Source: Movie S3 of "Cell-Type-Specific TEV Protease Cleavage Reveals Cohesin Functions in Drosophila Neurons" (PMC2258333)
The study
The authors made flies whose only Rad21, a subunit of the ring-shaped cohesin complex, carries sites for TEV protease. Expressing TEV in chosen cells or at chosen times cuts Rad21, so they can ask what cohesin does in dividing and non-dividing cells.

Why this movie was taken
It is part of the live imaging of embryos in mitosis of cycle 14. Maternally supplied Gal4 switches on a paternal UAS-TEV transgene when zygotic expression begins in cycle 14, so Rad21 is cut in that cycle. His2Av-mRFP1 (red) marks DNA and EGFP-Cid (green) marks kinetochores. Single confocal sections are shown, from stacks of five sections 600 nm apart taken every 15 s with a 100× objective. One panel; no clock or scale bar is visible in the frames supplied, and it is not stated whether each movie frame is one time point.

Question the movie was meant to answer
How do the chromosomes and their kinetochores behave over time in mitotic cells after Rad21 has been cut?

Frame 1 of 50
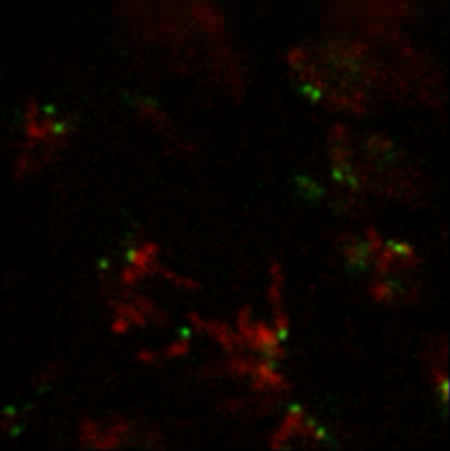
These are cells of a cellularised Drosophila embryo in mitosis 14, where His2Av-mRFP1 marks chromatin and EGFP-Cid, the centromeric histone H3 variant, marks where each kinetochore is built. Normally cohesin holds replicated sisters together, so their kinetochores face opposite poles and microtubules pull against that linkage. The resulting tension stabilises correct attachments and lines chromosomes up at the metaphase plate, until separase cuts Rad21 and the sisters part. Here TEV cuts Rad21 instead, independently of the checkpoint that restrains separase, so the movie asks what the spindle does with chromatids that nothing holds together.

The central cell is already in disordered mitosis. Its chromatin is condensed but forms no compact plate; it lies in two loose groups with arms strewn between them. Cid spots sit toward the outer side of each group, with several arms trailing inward, as expected if kinetochores are being pulled toward opposite poles. One long arm carries a single Cid spot at its end, consistent with a lone chromatid, although a sister could lie outside this thin optical section. Premature sister separation is therefore the likely reading, but one frame cannot exclude ordinary anaphase. Neighbouring cells also show scattered Cid spots, but their dimmer, partly out-of-focus chromatin leaves their stage uncertain.

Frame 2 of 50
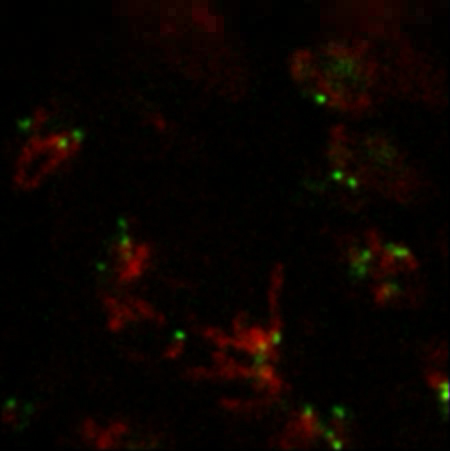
The spindle is still holding the central cell's chromosomes in two polar groups rather than gathering them at a plate. In the group with the long arm, several arms now trail roughly parallel toward the opposite group, behind Cid spots lined up on the outer side. This is what microtubule pulling at the kinetochores would produce, with the arms dragging behind. In the other group the Cid spots also stay outermost.

The long arm again ends in a single Cid spot, which makes a lone chromatid somewhat more likely, although one optical section still cannot rule out a hidden sister. Between the groups, one Cid spot with a short piece of chromatin has barely moved. It may be a chromatid whose kinetochore is poorly attached or pulled from both sides, but ordinary anaphase with a laggard also remains possible.

In the upper-left cell, a looped chromosome arm and separate Cid spots have become visible, probably mostly by moving into the section.

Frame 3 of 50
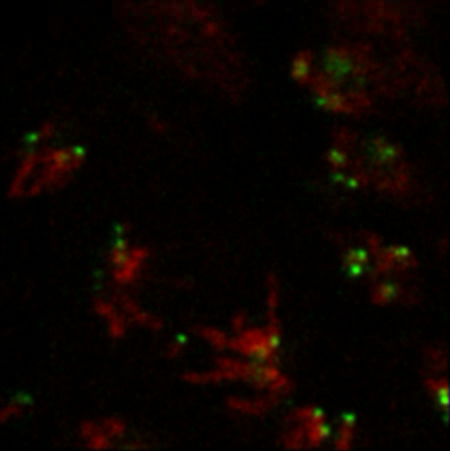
The central cell's spindle keeps the two chromosome groups apart and pulls them little farther, if at all: the Cid spots stay on the outer sides and the arms still trail inward. Successive frames may be neighbouring sections of one stack, so the missing poleward run does not yet exclude ordinary early anaphase. The stray chromatid also remains between the groups. Its Cid spot has barely moved, which fits weak attachment or opposing pulls.

The clearest motion is in the upper-left cell, where Cid spots and looped arms shift together toward the central cell, farther than the central groups do. The loop keeps its shape, with two Cid spots at its end nearer the central cell and a third beside it. Because the kinetochores do not lead away from their arms but move with them, this is more likely displacement of the spindle or whole cell than poleward pulling. Brighter Cid spots in the cells on the right probably reflect a changed depth in the section.

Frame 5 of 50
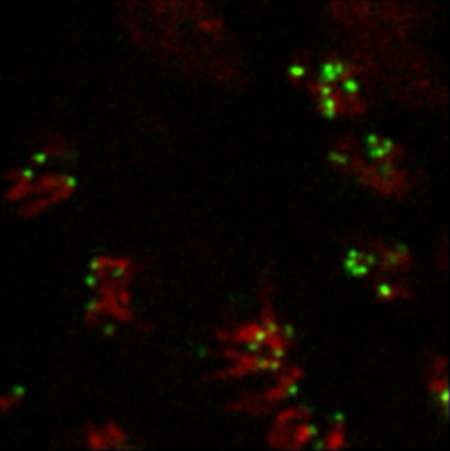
The central spindle still holds two groups with kinetochores toward the outside, and their outermost Cid spots are about as far apart as before. One group now looks like a compact block with Cid spots along its outer edge; in the other, kinetochores sit near the far side and arms trail inward. The arms that bridged the space between them have faded without the kinetochores moving poleward, so a deeper section through the same groups explains this better than chromatin being drawn to the poles.

The stray kinetochore fades almost in place, and a fainter Cid spot appears nearer the group with trailing arms. It is probably a second kinetochore lying deeper, although a moving stray would look similar. About eight Cid spots are visible in that group. A full set of separated sisters would give eight per pole, but one thin section cannot establish the count.

The upper-left cell keeps moving toward the central cell, its Cid spots and looped arms shifting together, which supports displacement of the whole cell or spindle. In the cells on the right, rings of Cid spots sharpen, probably kinetochores clustered near a pole coming into the section.

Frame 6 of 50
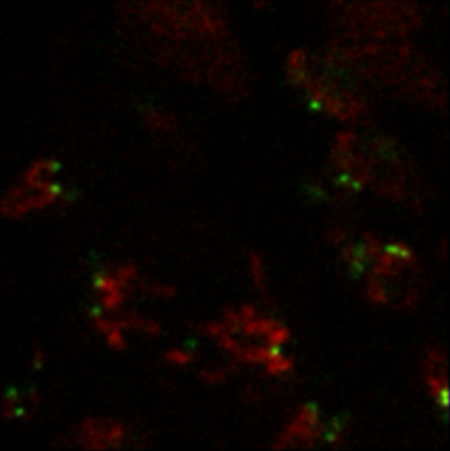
The central cell's chromosomes are still split between two poles, with at least one lagging chromosome or chromatid between them. Its two groups have hardly moved apart, and both still trail arms inward, so rapid anaphase remains unsupported.

A separate piece of condensed chromatin lies in the gap beside a weak Cid spot, close to where the stray kinetochore first lay. It is probably the same chromatid, still caught between the poles; weak attachment or opposing pulls would both explain it. Another chromatin fragment lies off to the side of the group with trailing arms, with no visible kinetochore, and could be an arm crossing the section.

Cid spots vanish or change position in nearly every cell at once, including the rings on the right, and the scene again resembles the first frames. That points to the stack returning to its starting depth, not to kinetochore loss or movement, so these counts cannot be compared with the previous frame. The upper-left cell, by contrast, stays displaced toward the central cell at this depth, so its shift was real.

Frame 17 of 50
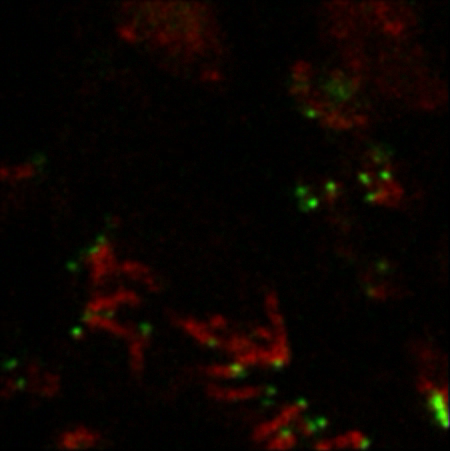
The central spindle still has condensed chromatids scattered between its poles, and they now stand out as individuals. In the group with the long arm, several rod-like arms lie side by side, some with a Cid signal at or near the poleward end, but these signals sit at very different distances from the pole. In this study's control embryos, kinetochores lead together in anaphase and soon gather at one spot, so this staggering favours chromatids prematurely separated by Rad21 cleavage, each probably moving on its own attachment. A similar rod in the lower cell also fits, though partners may lie outside the section.

The scene recurs every five frames, as expected of one pass through five depth sections, so frames 2, 7, 12 and 17 show true motion. Across them the stray kinetochore shifts from about midway between the poles to about a third of the way from the opposite group, where a short arm now hangs from it. It is probably being drawn toward that pole. A second Cid spot lies close beside it in frames 10 and 13, either its sister or another chromatid. The two groups remain about as far apart, with no sign of completed segregation.

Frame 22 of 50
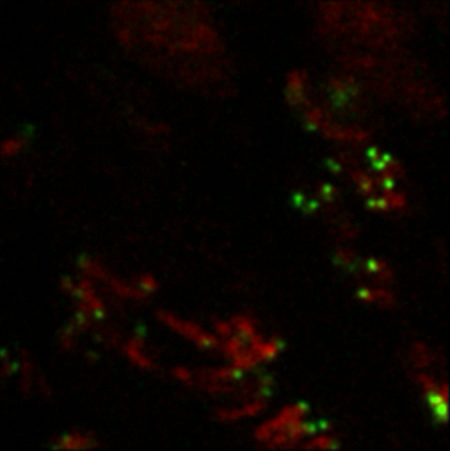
The central cell's chromatids are still scattered and moving unevenly, while its two groups stay about as far apart. If one depth pass is a 15 s time point, this matters: control embryos of this study go from a plate to two clearly parted groups in about 30 s, so segregation here remains uncoordinated rather than progressing.

In the group with the stray beside it, an arm now ends in a Cid spot facing the opposite group, while other Cid spots stay on the outer side. Without a sister linkage, kinetochores can attach to either pole and switch, so this chromatid may be turning toward the other pole, though overlap with another arm could mimic that. The stray kinetochore has barely moved since the last pass, so its approach to the nearer pole has paused, and its arm now slants toward the far group. In the far group, a separate rod still has Cid at its poleward end.

The long upright arm is missing from this section, but it and a second upright arm appear deeper, in frames 19 and 20, so depth rather than retraction explains its absence.

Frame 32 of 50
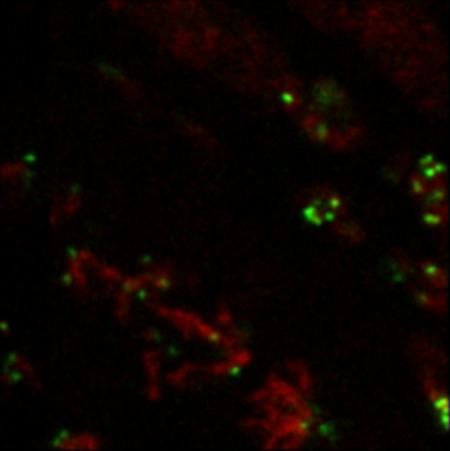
The central cell's chromatids are redistributing along the spindle, still not segregating. Several Cid spots now lie between the two groups, among arms that form an almost continuous chain from one to the other. The Cid-tipped arm facing the far group persists and lies a little farther toward it, supporting a change of direction over chance overlap. Two Cid spots now lie where the stray was: an arm hangs sideways near the first, while the second is nearer the far group, so which is the stray is unclear. Normal anaphase would have cleared this middle zone, so chromatids without cohesion are probably losing and remaking attachments, each moving independently.

The far group abruptly loses its outermost chromatin and kinetochores from view. In frame 30 a chromatin clump beside the lower cell is joined to the far group by a thin strand, and by frame 31 the lower cell's chromatin is larger. The outer part may have been carried off with it, or may never have belonged to this spindle.

On the right, one ring of kinetochores stays almost in place while two neighbouring groups move away together. Some of their Cid spots trail the chromatin, favouring displacement over anaphase. A gap in recording or a focus change could contribute to both shifts.

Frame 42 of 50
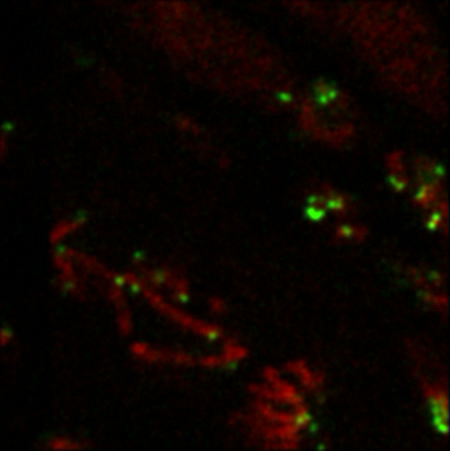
The central cell is still shuffling chromatids around a spindle that is not elongating: its two groups lie about as far apart as before, though a recording border now cuts the edge of one, and arms stay condensed, with no sign of mitotic exit. Single kinetochores, however, are travelling. At matched depth, the Cid-tipped arm that turned away from its own group has advanced toward the far group by about a tenth of the distance between the groups, while a far-group kinetochore beside its path stays put. That favours real reorientation and pulling toward the other pole. The rod that hung sideways has probably swung into line with the spindle: by frames 39 and 40 rods lie there with Cid at the end nearer the far group and the arm trailing behind, as expected once that pole pulls.

A long, thin strand crosses the middle, with a Cid spot at its far-pole end and others near its opposite end, so it may be two overlapping or tangled chromatids. The upright arm is still present in deeper sections, with Cid at its poleward base. The outer part of the far group is missing at all five depths, so it has moved away rather than slipped out of one section.

In the lower cell, parallel arms still trail from kinetochores on one side. The kinetochore ring on the right holds its place.

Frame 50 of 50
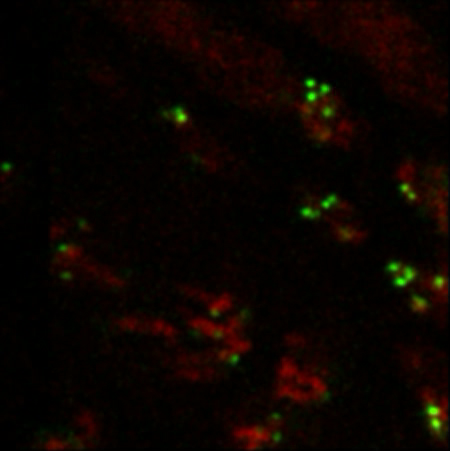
The central cell ends the movie without completing segregation: its outermost kinetochores are no farther apart, its arms remain condensed, and no daughter nuclei form. One chromatid has nevertheless probably changed sides. The Cid-tipped arm that faced away from its own group continues across the middle and now lies beside the far group's kinetochores, about four fifths of the way along, with chromatin trailing behind. It makes the uppermost of three roughly parallel arms whose Cid spots, at or near their poleward ends, are staggered along the spindle axis. This fits single chromatids pulled individually, as expected once Rad21 is cut; tracking between depth passes remains the uncertain step.

The long strand still crosses the middle in frame 46, with Cid near both ends, which favours two chromatids lying end to end or overlapping. Only separate pieces show in the deeper sections, including frame 50, so whether it has parted cannot be told. Most Cid spots between the groups have also gone from view. Two right-hand cells keep nearly the same kinetochore patterns at matching depths, so scanning alone is an unlikely cause. Yet the lower cell also changes sharply and new chromatin with bright Cid appears above the central cell, so local tissue movement may contribute, and I would not call this clearing late anaphase.

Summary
Cohesin normally links sister chromatids, so bipolar pulling creates the tension that lines chromosomes up. With Rad21 cut by TEV, that resistance is lost and each kinetochore can be pulled alone. The central cell is already disordered in frame 1: its condensed chromatin lies in two polar groups, with arms trailing inward and a stray kinetochore between. By frame 17 many arms look like individual rods with Cid near the poleward end, staggered along the spindle, and the stray has moved nearer one pole. From frame 22 an arm in one group points its Cid spot at the opposite group; by frame 50 that kinetochore has probably crossed from about a third to four fifths of the way to the other pole. By frame 32 chromatids chain across the middle, and the far group's outer part has moved away beside the lower cell. In frame 50 arms remain condensed, the groups are no farther apart, and no daughter nuclei have formed.

The scene breaks sharply after every fifth frame, so the movie is ten passes through five depths. If each pass is one 15 s time point, it spans only a little over two minutes, and motion is best read from depth-matched frames such as 2, 7, 12, 17, 22, 32 and 42. Abrupt shifts after frames 30 and 45 may hide gaps.

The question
The movie answers partly. After Rad21 cleavage, chromosomes appear as probable single chromatids that form no metaphase plate and stay scattered between the poles. Their kinetochores seem attached, since arms trail behind Cid spots (frames 3, 17 and 50), but they move out of step, and at least one probably reverses direction and travels to the other pole (frames 22, 32, 42 and 50). In the study's control movie, kinetochores instead leave the plate together, part within about 30 s and gather at one spot. Here segregation does not finish by frame 50. The movie does not show the moment of separation, and microtubules are unlabelled. Thin sections can hide sisters, and chromatids can be followed only between depth passes. Premature separation is therefore well supported rather than proven, and this cell's eventual outcome is unknown.

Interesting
The central spindle keeps its two groups about equally far apart while arms stay condensed. Checkpoint signalling from tensionless or detached kinetochores may be holding off mitotic exit; the title of another movie in this study describes a mitotic arrest after Rad21 cleavage, followed by adaptation and exit. I am fairly sure of the delay but unsure of its cause from this movie. Imaging Cyclin B-GFP and Mad2, with and without a *mad2* mutation, would test it.

Some chromatids reorient toward the opposite pole (frames 22 to 50). In other Drosophila work, isolated chromatids go through cycles of attachment and detachment driven by the error-correction machinery [PMC6168270], so Aurora B may be releasing tensionless attachments here. My confidence in the movement is moderate, and in the cause low, because overlapping arms could mislead the tracking. Faster volume imaging with labelled microtubules, with and without Aurora B inhibition, would test it.

A right-hand cell keeps a ring or cluster of Cid spots in place (frames 17, 32 and 50), and the kymograph shows it persisting from about frame 31. These may be kinetochores gathered around a pole seen end-on, already more fully segregated than those in the central cell. I am fairly sure of the clustering, not its meaning. A centrosome marker would help.

